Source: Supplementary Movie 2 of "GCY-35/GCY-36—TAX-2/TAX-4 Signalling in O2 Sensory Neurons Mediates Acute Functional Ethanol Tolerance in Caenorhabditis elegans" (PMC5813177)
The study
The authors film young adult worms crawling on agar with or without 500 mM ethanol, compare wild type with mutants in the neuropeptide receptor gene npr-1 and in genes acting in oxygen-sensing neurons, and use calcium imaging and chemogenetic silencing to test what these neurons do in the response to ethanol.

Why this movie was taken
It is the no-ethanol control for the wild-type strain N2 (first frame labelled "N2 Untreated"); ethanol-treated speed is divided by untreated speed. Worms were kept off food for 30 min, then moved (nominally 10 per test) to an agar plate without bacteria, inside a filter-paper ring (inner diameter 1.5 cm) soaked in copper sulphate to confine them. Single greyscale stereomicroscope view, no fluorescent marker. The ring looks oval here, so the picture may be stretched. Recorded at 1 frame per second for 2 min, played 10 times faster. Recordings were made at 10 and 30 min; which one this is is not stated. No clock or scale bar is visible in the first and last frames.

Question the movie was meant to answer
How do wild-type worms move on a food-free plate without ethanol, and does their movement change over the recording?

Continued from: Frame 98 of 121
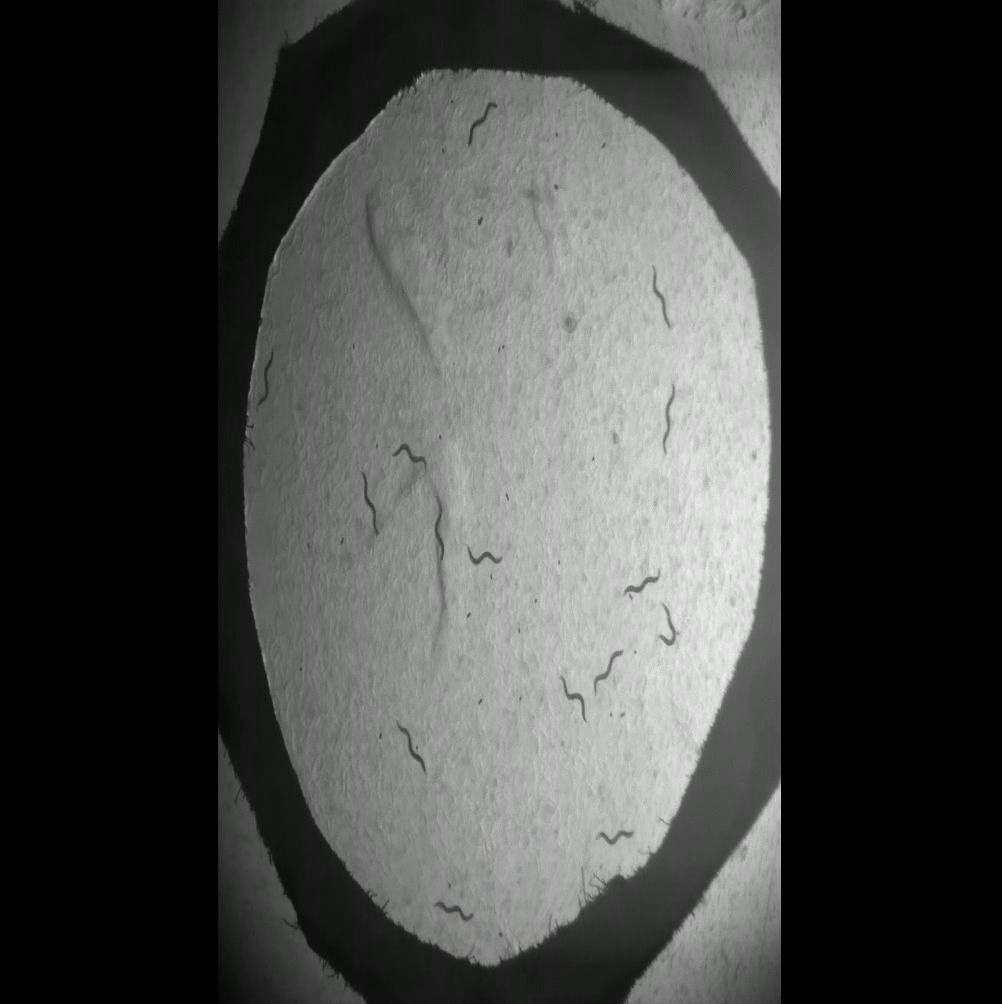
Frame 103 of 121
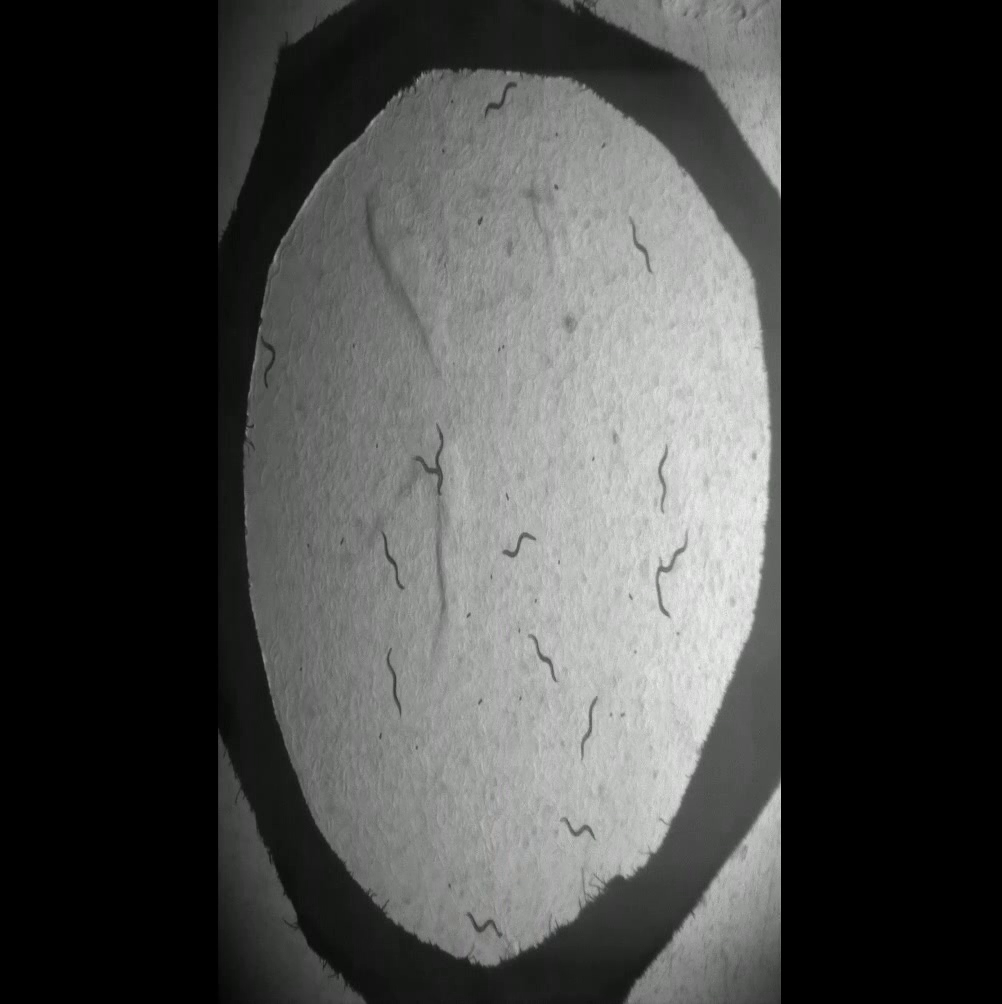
Forward drive retakes the worm that had hooked near the crowded rim, supporting the earlier reversal reading. Its swung-out end now leads and the body follows through the bend until it straightens, so that end is probably the head and the inner-end-first slide was backward. In other work, AVA-led backing gives way to forward drive through AVB. The worm's front end then reaches a neighbour's rear, and it keeps following without backing.

Contact seems to act more strongly mid-arena: one worm meets another's flank and slows for about two seconds, curling its front end against it while the other slides past. Mechanical obstruction or nose touch could explain this, but neither worm reverses.

At the opposite rim, a worm creeps along the edge toward projecting fibres, then withdraws by roughly half a body length and bends. ASH-sensed copper or fibre touch is likely. Open-field runners still make about 0.2 mm/s, so baseline speed holds.

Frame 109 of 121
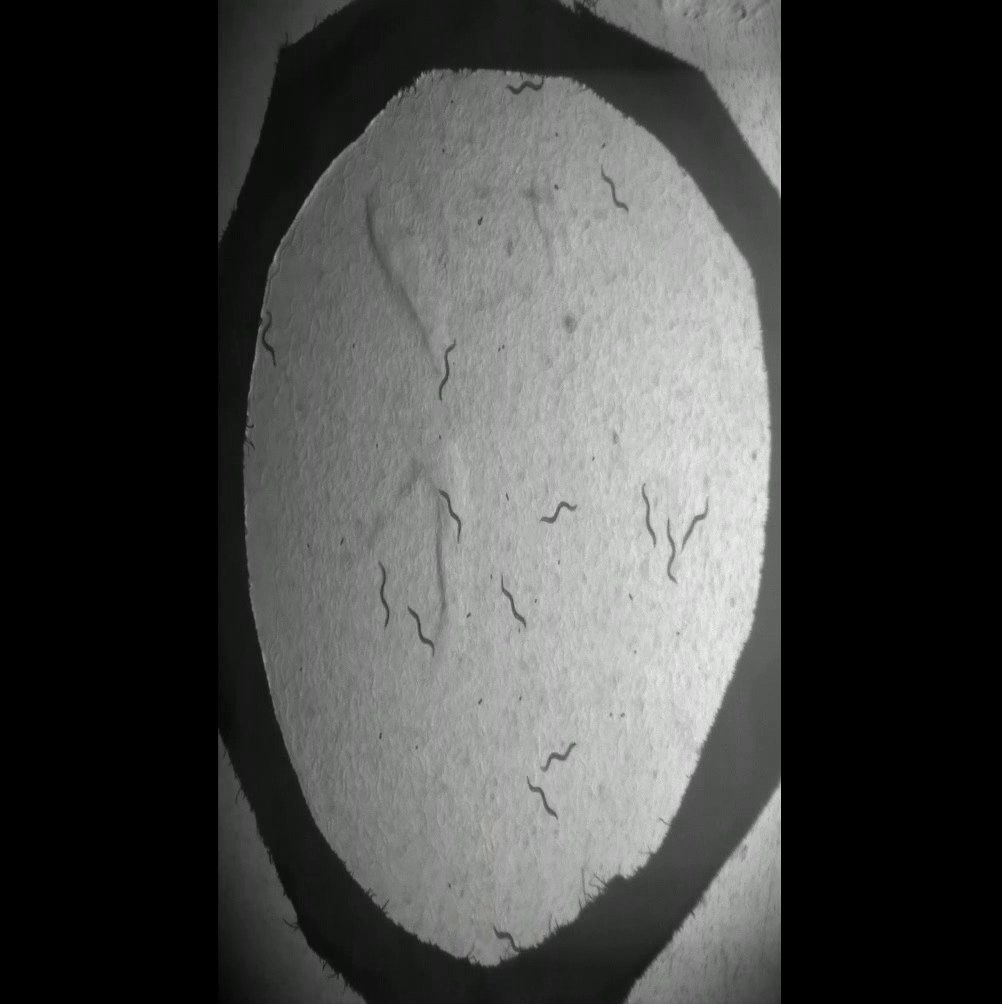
Forward drive resolves both kinds of interruption from the last interval. The mid-arena worm that had curled against a neighbour's flank straightens and advances across the space the neighbour has left, so the contact probably obstructed it briefly or biased its head bending without recruiting AVA. At the opposite rim, the worm that had withdrawn from the edge coils into a small closed loop for two to three seconds, then opens it. Backing followed by an omega-type turn strengthens the copper-avoidance reading, with ASH a likely trigger, though fibre touch remains possible.

Three worms meet near the crowded side. Two pass antiparallel while the third moves slowly away, and none reverses or lingers.

Steering accounts for the other redirections: a lower worm bends its front end and its body follows onto a roughly perpendicular heading, and the upper-rim worm swings alongside the barrier without backing. The lowest worm has just reached the paper. Despite one repeated frame, open-field runners hold about 0.2 mm/s, so baseline speed persists late in recording.

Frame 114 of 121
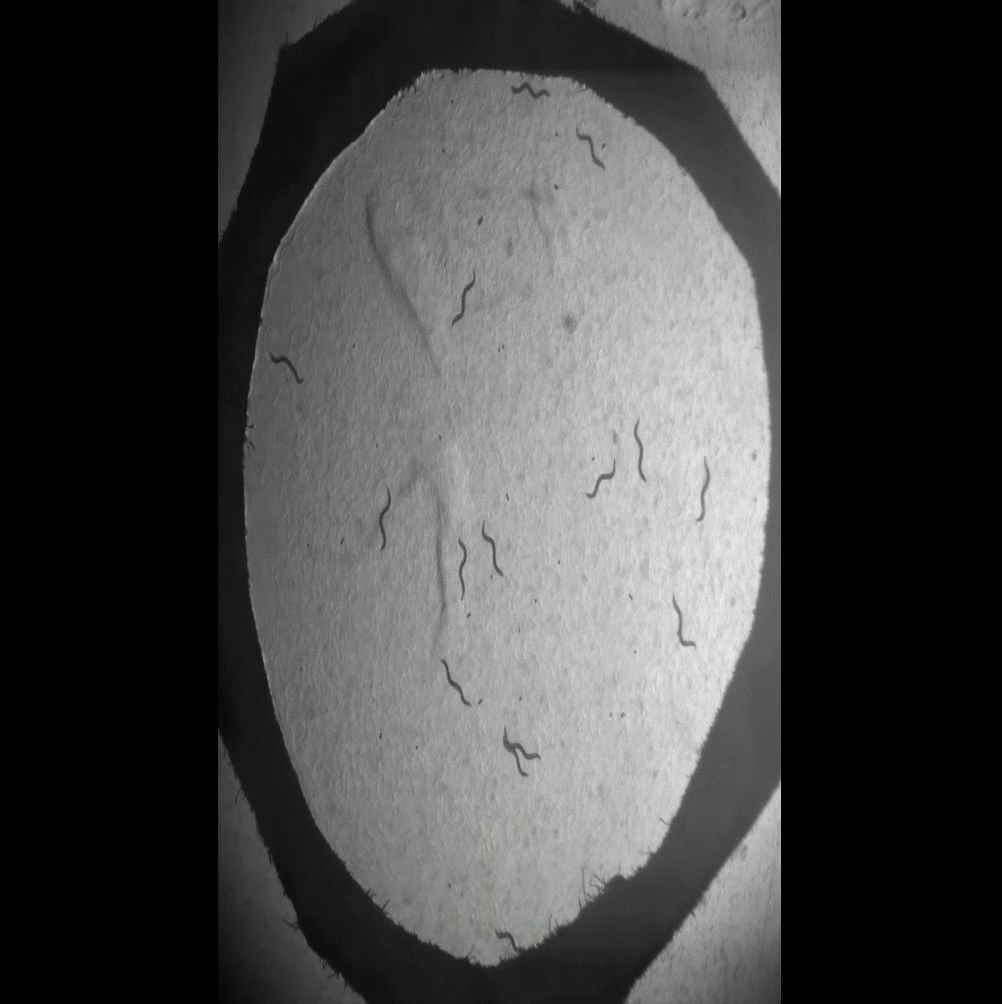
Forward drive carries most worms through this interval, while copper still holds or redirects a few. The worm at the opposite rim finishes its avoidance sequence: after its loop opened, it crawls away from the edge, its inner end leading and its body following. This fits forward command neurons such as AVB taking over after ASH-driven backing and a turn. The lowest worm stays against the paper with hardly any net movement, and the upper-rim worm mainly flexes in place. Neither visibly reverses, so copper or fibres can slow a worm without triggering escape.

The crowded-side trio disperses, one worm at only about half the usual pace and another sharply bending its leading end, probably to steer. Lower down, two worms converge until their front ends overlap; whether they slide past or back away is still open. Near the centre, two pass antiparallel without pausing.

Allowing for stretch and one repeated frame, most open-field runners make about 0.18–0.26 mm/s, so baseline speed still shows no decline.

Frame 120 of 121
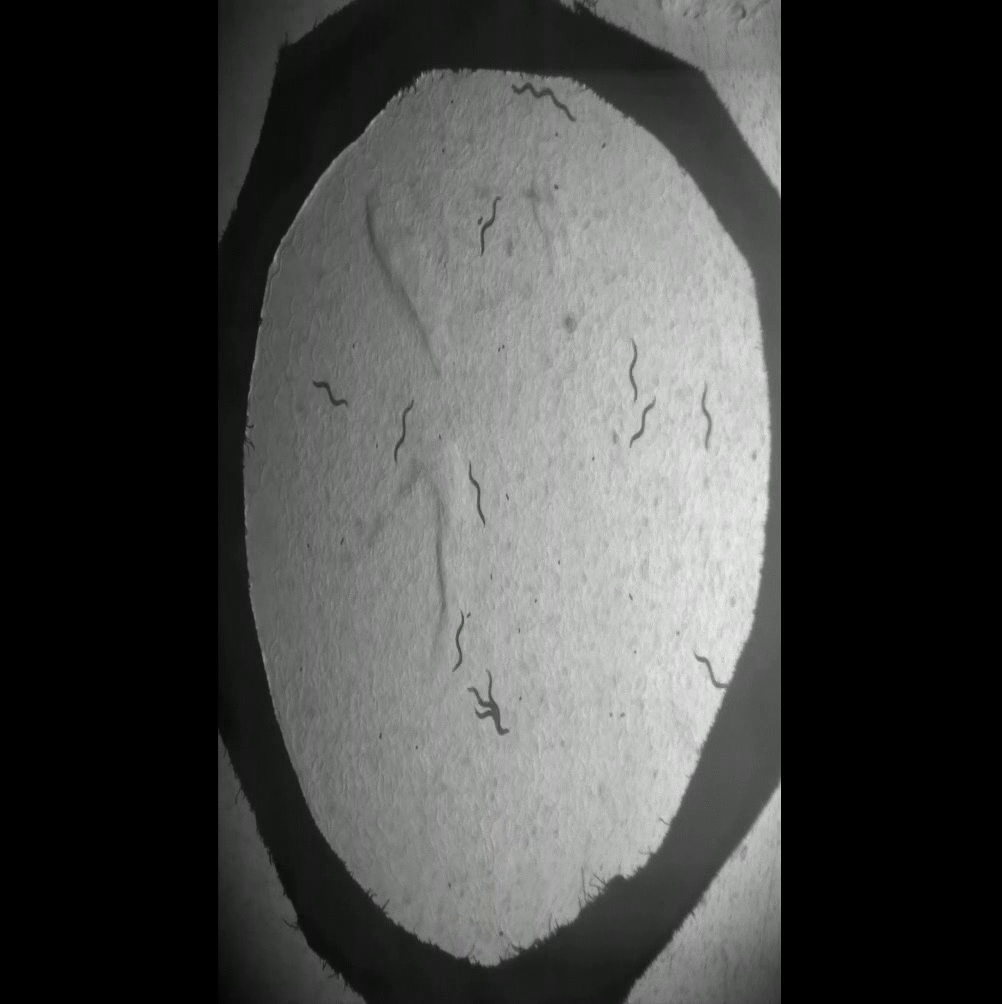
Forward drive still dominates as the recording nears its end: free runners make about 0.17–0.27 mm/s after allowing for stretch, so these untreated wild-type worms show no overall slowing across the roughly 110 s that can be seen. Individual paths change through intermittent reversals and steering.

The lower pair's front ends slide past the point of overlap without recoil, and the two lie and shift side by side until a third worm meets them. All three then tangle for about three seconds, still moving. Mechanical crowding is likelier than social aggregation, though whether they part is not seen. Elsewhere one worm's front end meets another's rear and both keep going.

Copper-soaked paper does not exclude every worm. The lowest worm, earlier held at the paper, threads forward along its margin, hidden in places, while a body bend arches out from the fibres. In the last second that arch shrinks and more of the rear shows again, so it may be starting to back out. ASH-type avoidance was therefore weak or delayed, or the fibres held the worm. The upper-rim worm flexes nearly in place and a neighbour slows after touching it, while the worm that escaped the opposite rim runs inward steadily.

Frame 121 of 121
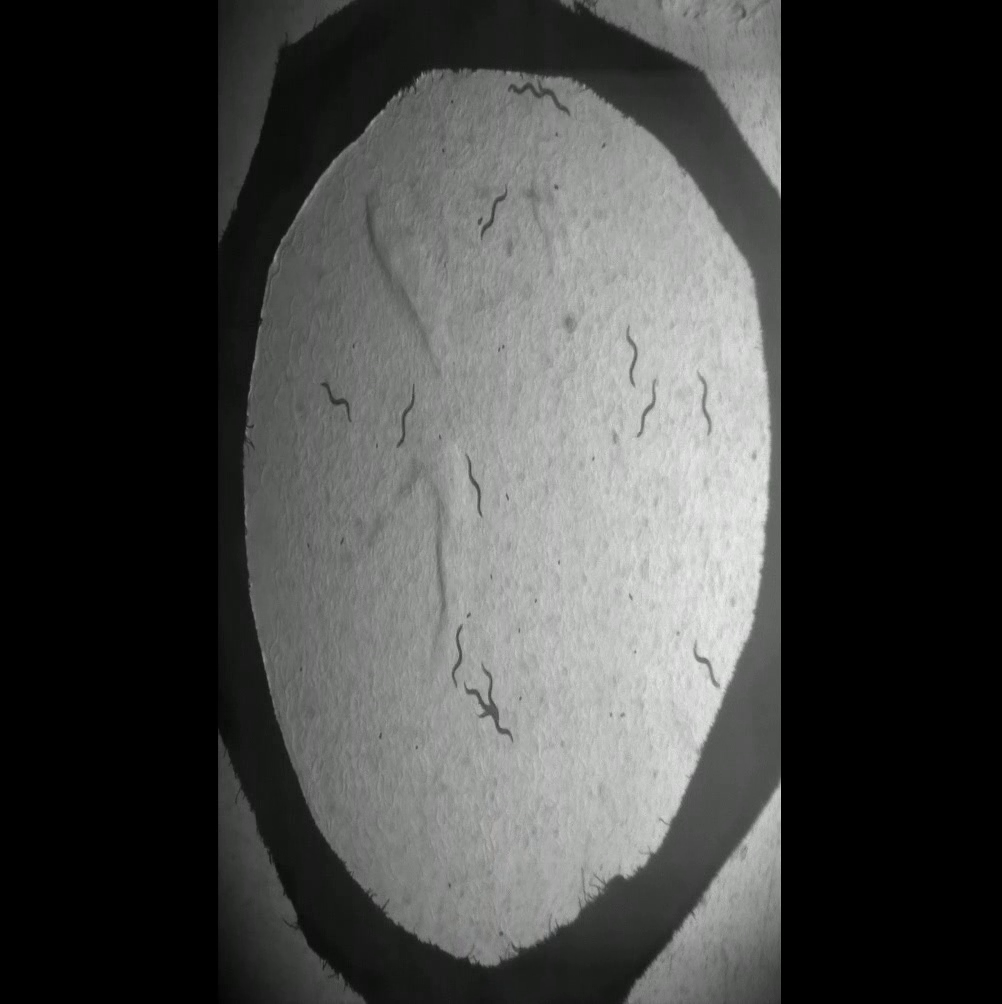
Forward drive persists in the last second: most free runners advance about 0.2–0.25 mm/s by the ring scale, although one near the centre makes only about 0.16 mm/s. The tangled trio begins to open out, with body ends extending in opposite directions while the middles still overlap. This supports mechanical crowding over social clumping, but separation is not seen. A fourth worm approaches them from above.

At the lowest point of the ring, the worm in the paper margin withdraws the arch of its front part while its rear stays out on the agar, which suggests backing, perhaps a late ASH response to copper or to the fibres. On the crowded side, the worm touching the copper paper draws away, inner end first. One step cannot distinguish ASH-driven backing from ordinary forward crawling. The upper-rim pair still overlaps and shifts only slightly.

Across the visible 110 s, untreated N2 sustained propagated body waves with no evident overall slowing. Reversals and deep turns occurred near copper and in open areas, while most contacts caused no retreat. The motor circuit thus supplies a steady baseline, with individual variation, but this movie cannot identify the neurons responsible or show ethanol's effect.

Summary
Alternating dorsal and ventral muscle contraction sends bends along each worm, and the agar's resistance turns them into thrust. In other work, AVB-type command neurons favour forward crawling, AVA drives backing, and RIV and SMD begin the deep turns that often follow long reversals (PMC3614513); no neuron is visible here. From the first visible frame (11), most of the 15 worms ran forward at roughly 0.2 mm/s, steering by gradual front-end bends. Brief reorientations interrupted these runs. Two bent worms uncurled by frame 16. Away from copper, worms backed and then turned at frames 47–55, 54–63, 62–73 and 65–75, usually with the former front end leading out of the bend. Copper-soaked paper was followed by backing at about frames 35, 44, 49, 67, 76 and 80, and by withdrawal then looping at 101–109, yet other worms followed the rim, and one threaded along the paper margin at 116–119 before seeming to back out. Most contacts, including a near head-on meeting at 64–69, caused no retreat. A three-worm tangle was only starting to open at frame 121.

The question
Untreated N2 worms crawl almost continuously, in forward runs broken by steering, short reversals and deep turns. With stretch allowed for, median net speed over five seconds was 0.19–0.20 mm/s early on (frames 13–49), 0.17–0.19 in the middle (49–85) and 0.21 at the end (85–121). There was therefore no net slowing, only a shallow mid-recording dip when more worms were reversing: I count about 15 clear reversals, most of them between frames 47 and 84. The same measurement gives about 0.03 mm/s for the companion ethanol-treated N2 movie, so a large slowing would not have been missed. Posture stayed coordinated throughout. The movie answers the question for about 110 s, since the first ten frames are blank. Limits are the inferred scale, about a dozen dropped frames (mostly made up by a double step), overlapping worms left out of the speeds, and one group of animals. It cannot show change between 10 and 30 min, and on its own it does not show ethanol's effect.

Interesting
First, worm-to-worm contact rarely triggered reversal (frames 22–33, 64–75, 92–98). Contact may be too gentle, or food-deprived worms may favour forward drive. I am fairly sure of the pattern, not the cause; film heads at higher magnification, and compare fed worms and nose-touch mutants.

Second, the copper barrier acted unevenly: some worms backed within seconds, some followed it, and one stayed in its margin for over ten seconds (frames 108–121). ASH responds to copper in other work (PMC2996360), but it may adapt, copper may be patchy, or paper touch may matter. The range of responses is clear, the cause is not. Compare water-soaked rings, copper doses and ASH-silenced worms; time spent slowed at the rim also lowers average speed.

Third, open-field reversals followed by turns persisted (frames 47–84) at least 40 min off food if the stated timings apply. In other work reorientation rate decays over tens of minutes, and its random timing alone can produce bursts in individual worms (PMC12310198), so these could be leftover spontaneous events or responses to diffused copper. The backing is clear in the paths; why it clustered mid-recording is not, and the numbers are small. Count reversals over an hour, with and without copper.

